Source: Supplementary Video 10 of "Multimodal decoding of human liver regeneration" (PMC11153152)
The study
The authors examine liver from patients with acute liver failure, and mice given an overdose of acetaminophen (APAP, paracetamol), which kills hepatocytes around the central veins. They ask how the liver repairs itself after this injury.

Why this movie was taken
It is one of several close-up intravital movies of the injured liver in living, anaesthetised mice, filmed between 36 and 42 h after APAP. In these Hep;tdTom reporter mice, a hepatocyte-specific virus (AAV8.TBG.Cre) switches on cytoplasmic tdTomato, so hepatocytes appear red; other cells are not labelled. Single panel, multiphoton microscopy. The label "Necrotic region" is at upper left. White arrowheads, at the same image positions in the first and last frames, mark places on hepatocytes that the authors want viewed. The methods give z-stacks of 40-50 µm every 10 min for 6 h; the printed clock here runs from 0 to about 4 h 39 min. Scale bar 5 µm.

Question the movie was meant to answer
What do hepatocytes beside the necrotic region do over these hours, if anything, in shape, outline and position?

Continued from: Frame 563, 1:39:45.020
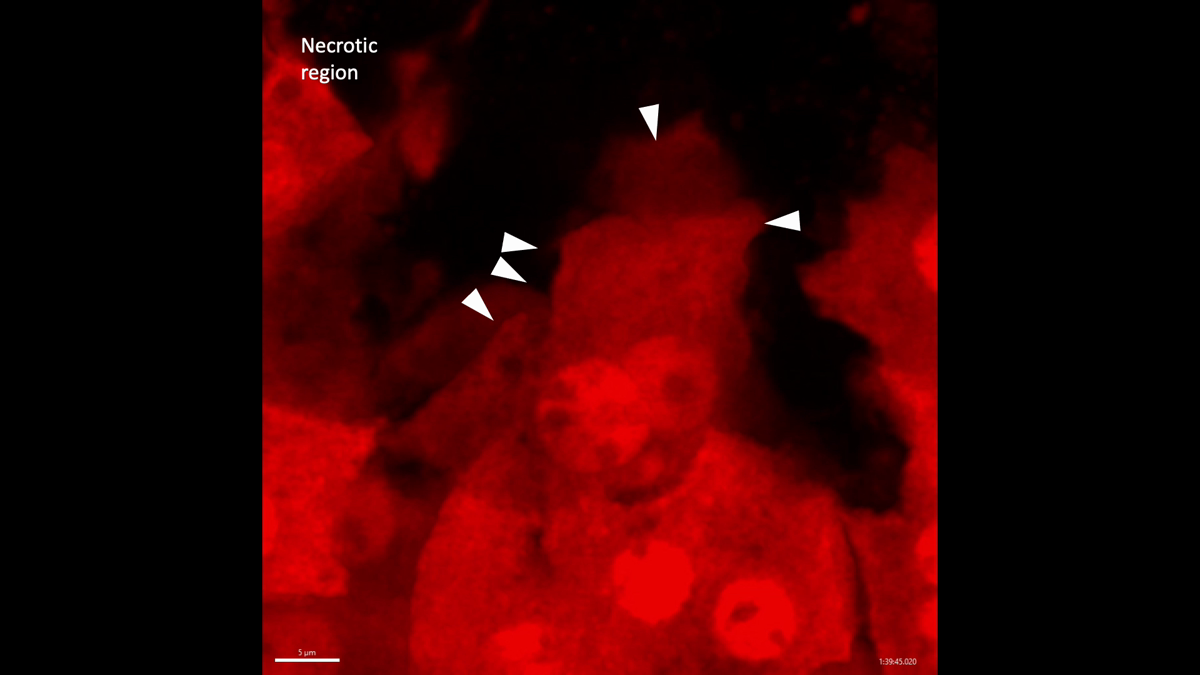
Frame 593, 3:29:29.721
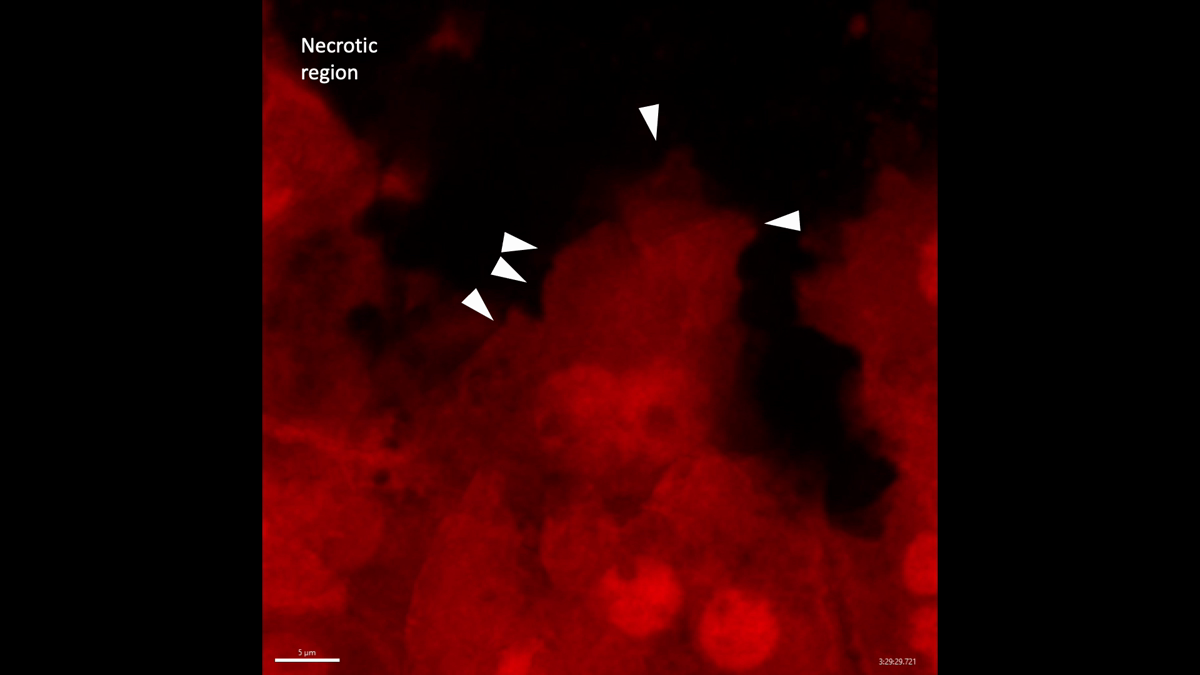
The border hepatocytes still make no clear advance; this repeats 1:40 to 3:30, so it adds no new biological time. The large two-nucleus cell shows how an edge can change shape without gaining ground. Its angular contact with the central cell rounds into a dome by 2:40, yet the dome's top recedes from the necrotic region about as far as the cell's own nuclei, so it is not pushing the central cell forward. Changing cortical tension could round it, but a different optical level is as likely.

The thin sheet deserves a caution. At 1:40 a sharp, nearly straight step in tdTomato separates it from the central cell's front; by 3:20 that step is curved, but part of it persists. In Supplementary Video 11, which shows the same cells at another depth, almost no sheet lies ahead of this front from 2:20 to 3:30. The sheet is therefore thin or confined to one level, as a lamellipodium would be, although a second hepatocyte lying partly beneath would also fit. Cytoplasmic tdTomato marks no membranes, so its owner is not certain.

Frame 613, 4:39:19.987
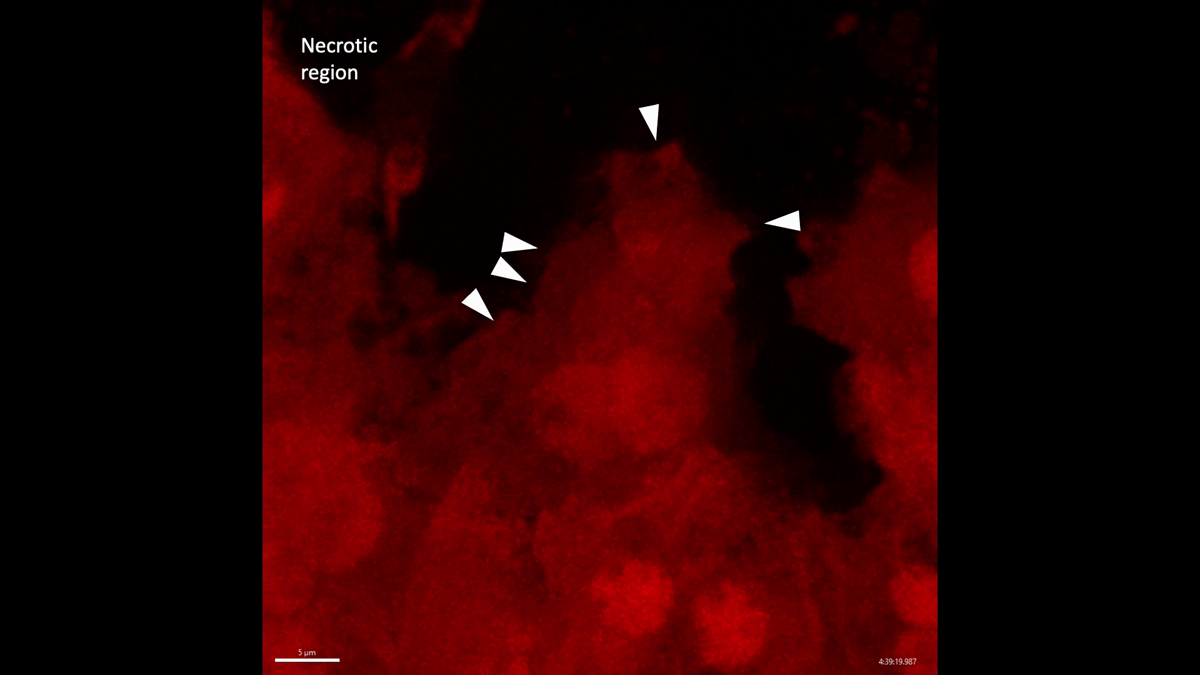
The border hepatocytes end this repeat of 3:30 to 4:39 without clear advance, and most of the reshaping at the authors' marks comes in the last 20 minutes. After 4:20 the pointed tip becomes a blunt front with two corners and a shallow dip between them, and the cleft beside the tapered hepatocyte largely fills. Actin-driven spreading could do both.

Other structures change in the same step, however. A nucleus in the tissue behind the hepatocyte across the gap appears about 2 µm farther from the necrotic region, with a dark pocket where its near edge was, while the large cell's two nuclei shift by under 1 µm. The paired central nuclei blur, and the separate process looks hollow. Drift of the whole tissue cannot explain these unequal changes; tilt or a new optical level probably can.

The companion movie of the same cells at another depth agrees: there the cleft is still open at 4:39 and the front has not advanced. Repair by migration remains possible but unshown.

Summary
APAP is converted to a toxic metabolite in hepatocytes around the central vein, which die. Survivors at the border must then restore the tissue by dividing, enlarging or moving in. The movie replays one sequence of about 4 h 39 min many times, so the repeats add no biological time.

In the first 20 minutes, nuclei and cell edges drift together by about 5 µm. Between 1:00 and 1:20, whole hepatocytes and a second central nucleus appear. Companion movies change abruptly at the same clock time, and Supplementary Video 11 shows the same cells, so imaged depth probably changed across the field. From 1:40 to 3:30, the central hepatocyte's blunt front rounds and its flank becomes scalloped by 2:40, with a cleft beside the tapered neighbour. A dim sheet ahead of it narrows until about 2:50, widens again by 3:20 and drops out briefly at 3:30. By 4:00, body and sheet form a continuous slope; by 4:39, the front is broad and ragged. The unlabelled gap, probably a sinusoid, stays open. No nucleus visibly divides.

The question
The movie answers this partly. Hepatocyte outlines beside the necrotic region change: compare the central cell's straight flank at 2:10 with its scalloped flank at 2:40. Supplementary Video 11, cut at another depth, shows the same flank change at the same time, so this is probably real membrane ruffling and the best-supported event here. Position shows no advance: the sheet's tip ends no farther from the nuclei than at 1:40, and the front at the second depth ends where it began. The first and last frames are a poor pair, because drift and a probable depth change put different cell edges under the fixed arrowheads. The authors' captions for the companion movies describe motile hepatocytes with membrane ruffling and lamellipodia. The scalloped flank and thin sheet fit that reading, but cell migration and wound closure are not shown in this field.

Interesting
The sheet lies ahead of the central cell here but is almost absent at the second depth after 2:20, so it is thin or confined to one level, as a lamellipodium would be; another hepatocyte beneath is possible. Confidence is moderate. Its signal rises from about 0.5 to 0.6-0.7 of the cell body's, but a dim hepatocyte nearby gains as much, so inflow of cytoplasm is not shown. Membrane and F-actin reporters, with full z-stacks, would decide; blocking Arp2/3 would test whether actin drives it.

A separate tdTomato-positive process persists in the necrotic region, fading at 3:30 and reappearing by 3:40 with a tail. It could belong to a hepatocyte mostly out of plane, or be a detached fragment. Confidence in either is low. Three-dimensional reconstruction and sparse multicolour labelling would trace its origin.

The large hepatocyte holds two nuclei, and the central cell probably does too. I am fairly confident of the first. Just over half of hepatocytes were binucleate in one mouse study (PMC5671579), so this need not mean recent division, but whether they reshape at the border differently from mononucleate cells is unknown. Membrane and DNA labels, with EdU and ploidy measurements across many border cells, would test this.

